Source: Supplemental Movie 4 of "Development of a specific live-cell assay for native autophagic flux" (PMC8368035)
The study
The authors build reporter cells in which the autophagy protein LC3 is fluorescently tagged at its own gene, screen drug libraries for compounds that change autophagy, and test selected compounds in human neurons and in neuronal models of ALS and frontotemporal dementia.

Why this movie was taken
It is part of the description of tagged LC3 in living human motor neurons. The cells are induced motor neurons at day 14, made from human iPSCs by inducible expression of Ngn2, Isl1 and Lhx3. GFP is inserted at the endogenous MAP1LC3B gene, so the single grey channel shows GFP-LC3: LC3 can be diffuse in the cytoplasm or incorporated into autophagosome membranes. Cells were filmed live 5 h after adding a compound listed as AZD5364 (5 µM); no untreated cells are shown alongside. One panel, played at actual speed; no clock is printed, and the methods give a 75 ms exposure for this type of imaging. Scale bar 10 µm.

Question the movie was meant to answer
How is GFP-LC3 distributed in the axons of these living neurons, and what, if anything, does it do over time?

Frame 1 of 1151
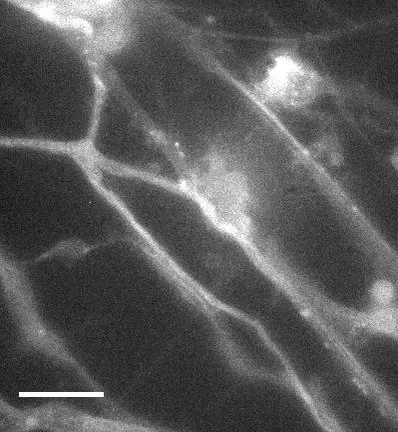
These are living human motor neurons whose own LC3B carries GFP, so the signal follows LC3 at its native expression level. Most LC3 is normally soluble in the cytosol. When autophagy starts, some is lipidated onto the growing phagophore, and the closed autophagosome then shows as a small spot. In other neurons, autophagosomes form mainly in the distal axon, and dynein carries them along microtubules toward the soma while they fuse with late endosomes and lysosomes, where acidity and proteolysis eventually dim the GFP. The compound is probably the AKT inhibitor AZD5363; if so, 5 h of treatment should relieve mTORC1's brake on autophagy. Without untreated cells, the movie can show what LC3 does but cannot credit the drug.

At this moment, LC3 is mostly diffuse. It fills the neurites, some probably bundled, and is strongest in the thick cell bodies, partly because more cytoplasm lies in the light path. Against this pool, a thin neurite beside the central cell body holds a few compact, submicron spots, and fainter ones dot other processes. They are candidate autophagosomes, though LC3 aggregates or small swellings could look similar. Directed travel within the neurite would favour vesicles; one frame cannot show it, nor which processes are axons.

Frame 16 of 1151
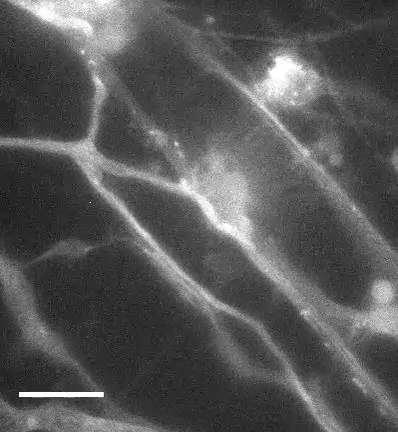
LC3 is almost holding still here, and very little time has passed. The file shows each recorded image about 2.3 times, so if recorded images are 75 ms apart, this interval is only about half a second. That is too short for autophagosomes to form or be degraded, and the diffuse pool in cell bodies and neurites has not visibly changed, as expected for a soluble protein near steady state.

The spots in the thin neurite beside the central cell body persist and shift by under 0.1 µm, and the one farther along the thicker process below that cell also stays put, so they are real structures and not noise. In other neurons, a vesicle on a dynein run would cover only a quarter to half a micron in this time, so these are paused, tethered or moving very slowly, which is common for autophagosomes between runs but equally fits aggregates.

One small spot at the edge of the upper cell body shifts about 0.3 µm, which could be the start of a run, though it is faint and a second spot near it only becomes clear now. Focus or image smoothing could explain that clearing, so I would not call it arrival or new formation.

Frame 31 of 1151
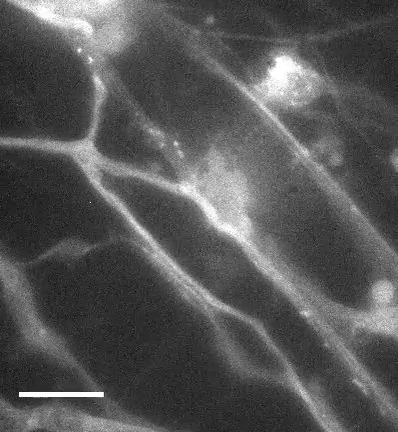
LC3 spots at the upper cell body have begun to travel, while the others hold position. Where the thin neurite meets that cell body, the leading spot moves about 0.5 µm along the cell's edge in half a second (75 ms per recorded image), close to 1 µm/s, and the trailing one follows by roughly 0.2 µm. The neurite just below stays put. Speed and a common direction fit vesicles drawn toward the soma by motors on microtubules. The spacing between the two widens from about 1.5 to 1.8 µm, so a single flexing process or membrane carrying both is less likely, though the run is still short. Their persistence makes them real structures, but not proven autophagosomes.

Beside the central cell body, the two spots at the edge of the thin neurite stay fixed. A third becomes visible in the neurite next to them late in the interval and may already be shifting by about 0.2 µm. A focus change probably helps reveal it, since fine texture sharpens elsewhere too, so this is not evidence of new LC3 recruitment. The spot on the thicker process below is stationary, and the diffuse pool is unchanged.

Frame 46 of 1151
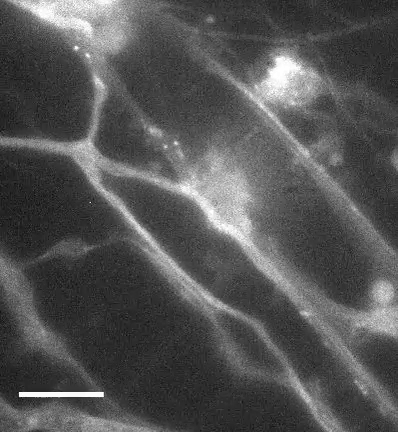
LC3-bearing structures are now travelling in two places. In the thin neurite beside the central cell body, the spot that had just come into view advances about 0.4 µm toward that cell body in half a second (75 ms per recorded image), nearly 1 µm/s. The two spots parked at the neurite's edge move under 0.1 µm, so neither drift nor flexing carries it. A vesicle pulled along microtubules is the likeliest reading, and its persistence shows it is a real, separate structure.

At the upper cell body, the two compact spots continue along the cell's edge, the leading one by about 0.45 µm and the trailing one by about 0.6 µm, while the thicker neurite just below stays in place. Their motion is steady, not start-and-stop, at around 1 µm/s or slightly more, and the trailing spot is gaining. That fits two vesicles each with its own motors better than one shared carrier, although they still move the same way along the same path.

The spot on the thicker process remains parked, and the diffuse LC3 pool is steady, with no visible net shift to puncta.

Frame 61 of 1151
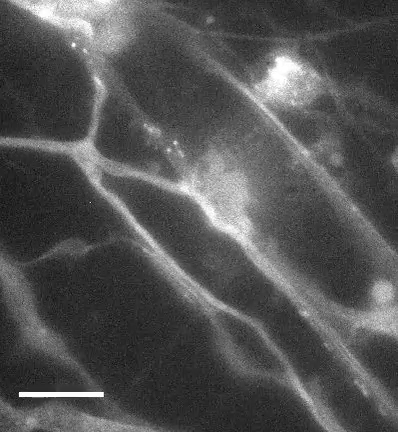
The moving LC3 spot in the thin neurite continues on its own toward the central cell body. It advances another 0.5 µm or so in half a second (75 ms per recorded image), about 1 µm/s, while the spot parked roughly 1 µm away stays put. The advance is gradual, not a single jump, and now totals about 1 µm in one direction, so a vesicle pulled along microtubules explains it better than constrained wandering. The speed is brisk compared with trip averages for neuronal LC3 vesicles, for example about 0.2 µm/s in rodent cortical axons (PMC11455771), but those averages include pauses. Its direction cannot be called retrograde until the neurite's parent soma is known.

At the upper cell body, both spots move on toward the cell edge, by about 0.45 and 0.6 µm. The trailing one keeps gaining, narrowing the gap from about 1.6 to 1.5 µm, which again favours separate vesicles over a shared carrier. The trailing spot dims, which leaving focus could explain as readily as LC3 loss. The spot on the thicker process stays parked and the diffuse pool is unchanged.

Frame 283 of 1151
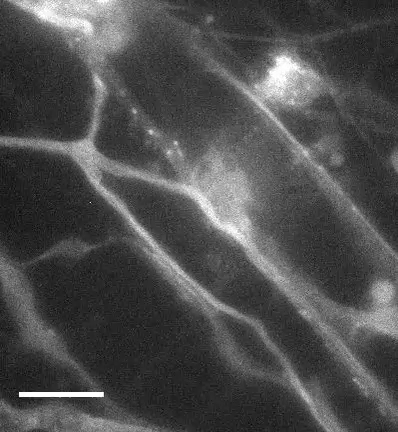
The thin neurite now carries LC3 traffic in both directions. Over this interval, about 7 s at 75 ms per recorded image, the moving spot runs some 4 µm to the margin of the central cell body at about 0.7 µm/s, passing the parked pair without stopping. There it meets another spot, which heads the other way at about 0.8 µm/s and ends level with the parked pair. Late in the interval, one bright spot farther along the neurite, which had crept toward the upper cell body, resolves into two. One travels about 2 µm back toward the central cell body at over 1 µm/s, while the other moves about 1 µm away, ending some 3 µm apart. The parked spots keep their place, so motor-driven vesicles are now the strong reading over aggregates.

If this is one axon, its microtubules point one way, so dynein probably pulls some vesicles and kinesin others. In a dendrite with mixed polarity, or in several bundled processes, one motor type could do both. Two vesicles separating after overlapping is likelier than fission, but the frames cannot decide.

At the upper cell body, the leading spot stops for about a second and the trailing one moves past it, so the two were independent vesicles. Both then fade, with only an intermittent spot left, favouring loss of focus over degradation. The diffuse LC3 pool and the spot on the thicker process are essentially unchanged.

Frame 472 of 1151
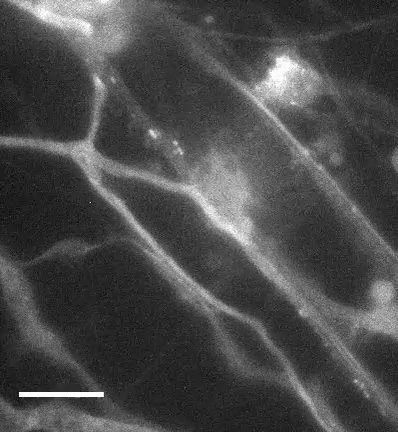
LC3-positive vesicles in the thin neurite now make long runs and meet each other. Over this interval, about 6 s at 75 ms per recorded image, the largest move is a spot that travels nearly 5 µm toward the upper cell body at about 1.1 µm/s. Near the middle of the neurite, two spots about 2 µm apart close in over the last second and a half, each moving some 0.7 µm at roughly half a micron per second, and they end as one bright, elongated spot. Docking or fusion is possible, as autophagosomes mature by fusing, but two vesicles passing within the resolution limit would look the same.

At the margin of the central cell body, one spot arrives and another leaves, passing each other closely. The outgoing one moves about 2 µm at roughly 1 µm/s and draws level with the parked pair, which has not moved, so again this is not drift. Opposing runs within one process support opposing motors, or mixed microtubule polarity if it is a dendrite or a bundle.

The spot on the thicker process and the small spots in its distant part stay in place, and diffuse LC3 is unchanged, so existing vesicles are being redistributed.

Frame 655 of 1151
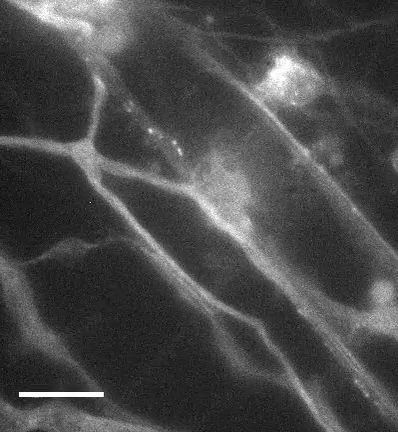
LC3-positive vesicles keep shuttling both ways in the thin neurite, and one of them reverses. This interval lasts about 6 s at 75 ms per recorded image. The bright merged spot stays single for only about a second. Then a spot leaves it toward the upper cell body and covers over 4 µm at about 0.9 µm/s, while a bright one remains behind. So there was no lasting merger, and passing or brief contact is the better reading. The fainter spot now about 1.3 µm closer to the central cell body is a different one, which came up from beside the parked pair in steps, pausing for a second or more.

Meanwhile, the spot that had run toward the upper cell body hesitates, turns and comes back about 3.5 µm at roughly 1 µm/s. A single vesicle that changes direction probably carries both dynein and kinesin, though switching between oppositely oriented microtubules would also do it. It ends beside the outgoing spot, the two about 0.7 µm apart across the neurite.

The two spots nearest the central cell body remain parked, probably tethered. The spot on the thicker process is unchanged, but in its distant part one spot leaves a parked neighbour and moves away from the central cell body. Diffuse LC3 is broadly unchanged.

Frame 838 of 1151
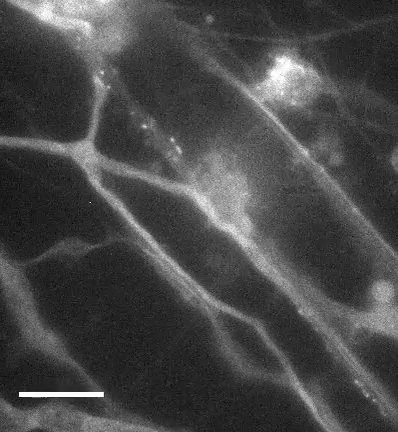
LC3-positive vesicles pass one another in the thin neurite and run on, so traffic is clearly two-way. The two spots that had closed in pass side by side, resolved as separate structures about half a micron apart across the neurite. Over about 6 s (75 ms per recorded image), one continues more than 8 µm toward the central cell body at about 1.4 µm/s. Another spot, coming from near the upper cell body along the neurite's other edge, also heads that way and reaches almost 2 µm/s. Separate lateral tracks fit different microtubules within one process, or several processes bundled together.

The other spot of the passing pair goes on to where the neurite approaches the upper cell body and pauses there for over a second beside a fainter neighbour. It then runs on about 1.8 µm at roughly 1 µm/s, leaving the fainter one in place. Two overlapping vesicles, one of which re-engages its motors, therefore explain this better than fission. If the neurite belongs to that cell, the run is retrograde and probably dynein-driven.

The brightest mid-neurite spot creeps about 0.8 µm the same way, a new spot leaves the margin of the central cell body, and the pair beside that cell remains nearly parked. In the distant thicker process, one spot moves about 2 µm out, pauses and starts back. Diffuse LC3 is unchanged, so this is redistribution of existing vesicles rather than detectable new recruitment.

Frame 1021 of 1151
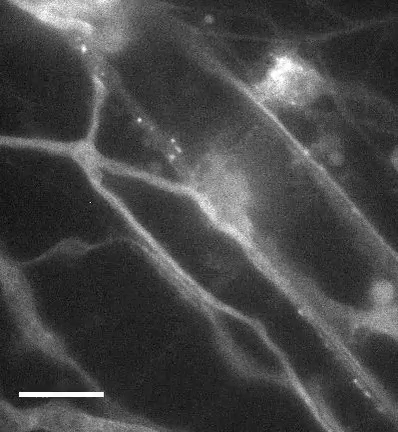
LC3-positive vesicles come to favour one direction, toward the upper cell body, over these 6 s (75 ms per recorded image). Early on, one spot still finishes a run into the margin of the central cell body, so traffic is not one-way. After that, several advance independently the other way. The bright spot that had paused near the upper cell body goes on about 3.5 µm, with a halt of about a second, and reaches that cell body's edge at around 0.7 to 0.9 µm/s before stalling. A fainter one follows from mid-neurite, covering about 5 µm at roughly 1.2 µm/s, then slows and fades among other spots, through focus or LC3 loss. Another creeps forward past the parked pair in steps, and the bright mid-neurite spot creeps only about 0.2 µm/s. A new one emerges beside the central cell body and runs about 2 µm away from it at roughly 1 µm/s, nearing the parked pair, which has not moved.

If this is an axon of the upper cell, dynein is probably winning over kinesin, delivering autophagosomes to the lysosome-rich soma. A few seconds of bias cannot prove that. The emerging spot probably came into focus rather than formed so quickly.

In the distant thicker process, the shuttling spot returns to its parked neighbour. Diffuse LC3 is unchanged.

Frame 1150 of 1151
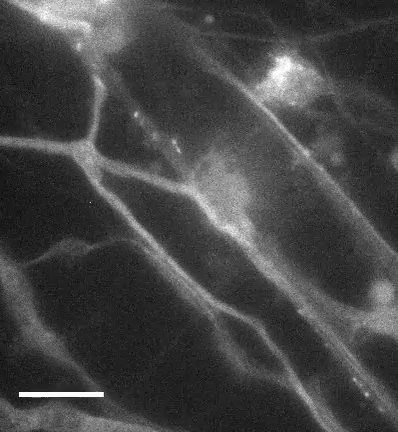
LC3-positive vesicles keep a bias toward the upper cell body, though most now move slowly or stall. The exception is the spot that had emerged beside the central cell body. It runs about 2 µm farther at roughly 1 µm/s (75 ms per recorded image), leaving both parked neighbours behind, which argues against capture or fusion there. After a pause of nearly a second it moves about 1 µm more and fades, through defocus or LC3 loss. The leading mid-neurite spot nets only about 0.8 µm in roughly 4 s, as expected if its motors engage intermittently. The spot at the upper cell body moves about 0.7 µm along its edge, turns back and shifts sideways, and dims by over a third, so I cannot say it entered the soma.

The paired spots in the distant thicker process stay put, and diffuse LC3 is unchanged. Over this movie, then, most LC3 stays diffuse while a few probable autophagosomes run both ways at around 1 µm/s, pause or reverse. Net clearance toward a soma, autophagic flux and any drug effect remain unproven.

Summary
LC3 in these neurons exists as a large soluble pool and a small, probably membrane-bound fraction that motors can move along microtubules. The file holds 500 different images, each shown about 2.3 times, so the movie lasts about 38 s if images were recorded every 75 ms. Diffuse LC3 fills somata and neurites throughout; it dims by about a fifth or less, together across the field, which is probably bleaching. A neurite between the central and upper cell bodies, about 2 µm wide, holds most of the moving spots, which are probable autophagosomes.

Within the first 2 s, two spots run along the edge of the upper cell body and one advances in the neurite toward the central cell body, all at about 1 µm/s, while a nearby pair stays parked. That runner reaches the central cell body's margin by about 7 s, and by 9 s (frame 283) spots travel both ways. Two meet near 15 s (frame 472), but a spot leaves the site about a second later, so lasting fusion is unlikely. One spot runs nearly 5 µm toward the upper cell body, then reverses and travels back to the central one. Another goes about 13 µm the other way between about 17 and 33 s. At least four spots run toward the central cell body, but more run toward the upper one, especially in the last 8 s. Runs are typically 0.6 to 1.4 µm/s and reach almost 2 µm/s, with pauses of a second or more. Opposing motors and tethering probably produce this stop-and-go traffic.

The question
The movie answers this partly. LC3 is mainly diffuse, with few compact spots, and some of those spots run both ways, pause, reverse, meet and separate, while others stay parked. Frames 1 and 46 show the distribution; frames 16–61 show the first independent runs; frames 61–838 show two-way traffic and one reversal; frames 838–1150 show the later bias and stalling. The kymograph supports intermittent occupancy, with spots lingering for up to about 8 s at one place.

The authors call this axonal transport, but without an axon marker in the movie the neurite could be a dendrite or a bundle, and its parent soma is uncertain. In rodent cortical axons, moving LC3 spots are mostly retrograde and most spots are static (PMC11455771), so this much two-way traffic is notable but not diagnostic. Without a lysosomal marker, spot identity and fate remain open. Untreated cells would be needed to judge a drug effect, and spot movement alone does not measure flux.

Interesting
1. Moving LC3 spots concentrate in one neurite, while several thicker neurites, including the one crossed lower in the kymograph, show mainly diffuse LC3 or a few parked spots. One spot in the distant thicker process does shuttle about 2 µm out and back. Autophagosome load or motility may differ between processes or cells. I have low-to-moderate confidence, because a strong diffuse signal or focus could hide spots. Test with z-stacks, axon and dendrite markers, and lipidation-deficient GFP-LC3 (G120A).

2. Two spots at the neurite's edge beside the central cell body stay within about half a micron throughout, while several others run past them. They could be tethered or in contact with lysosomes or other organelles. I am confident that they stay, since both can be followed continuously, but not why. Test with longer imaging, LAMP1 or LysoTracker, and mitochondrial and ER markers.

3. One spot reverses, and opposing spots pass on tracks about half a micron apart without merging. This could reflect motor switching on one vesicle, mixed microtubule polarity, or several bundled processes. I am confident of the motion, not its mechanism. Test with EB3 comets, dynein or kinesin inhibition, two-colour vesicle tracking, and sparse labelling to separate bundled neurites.

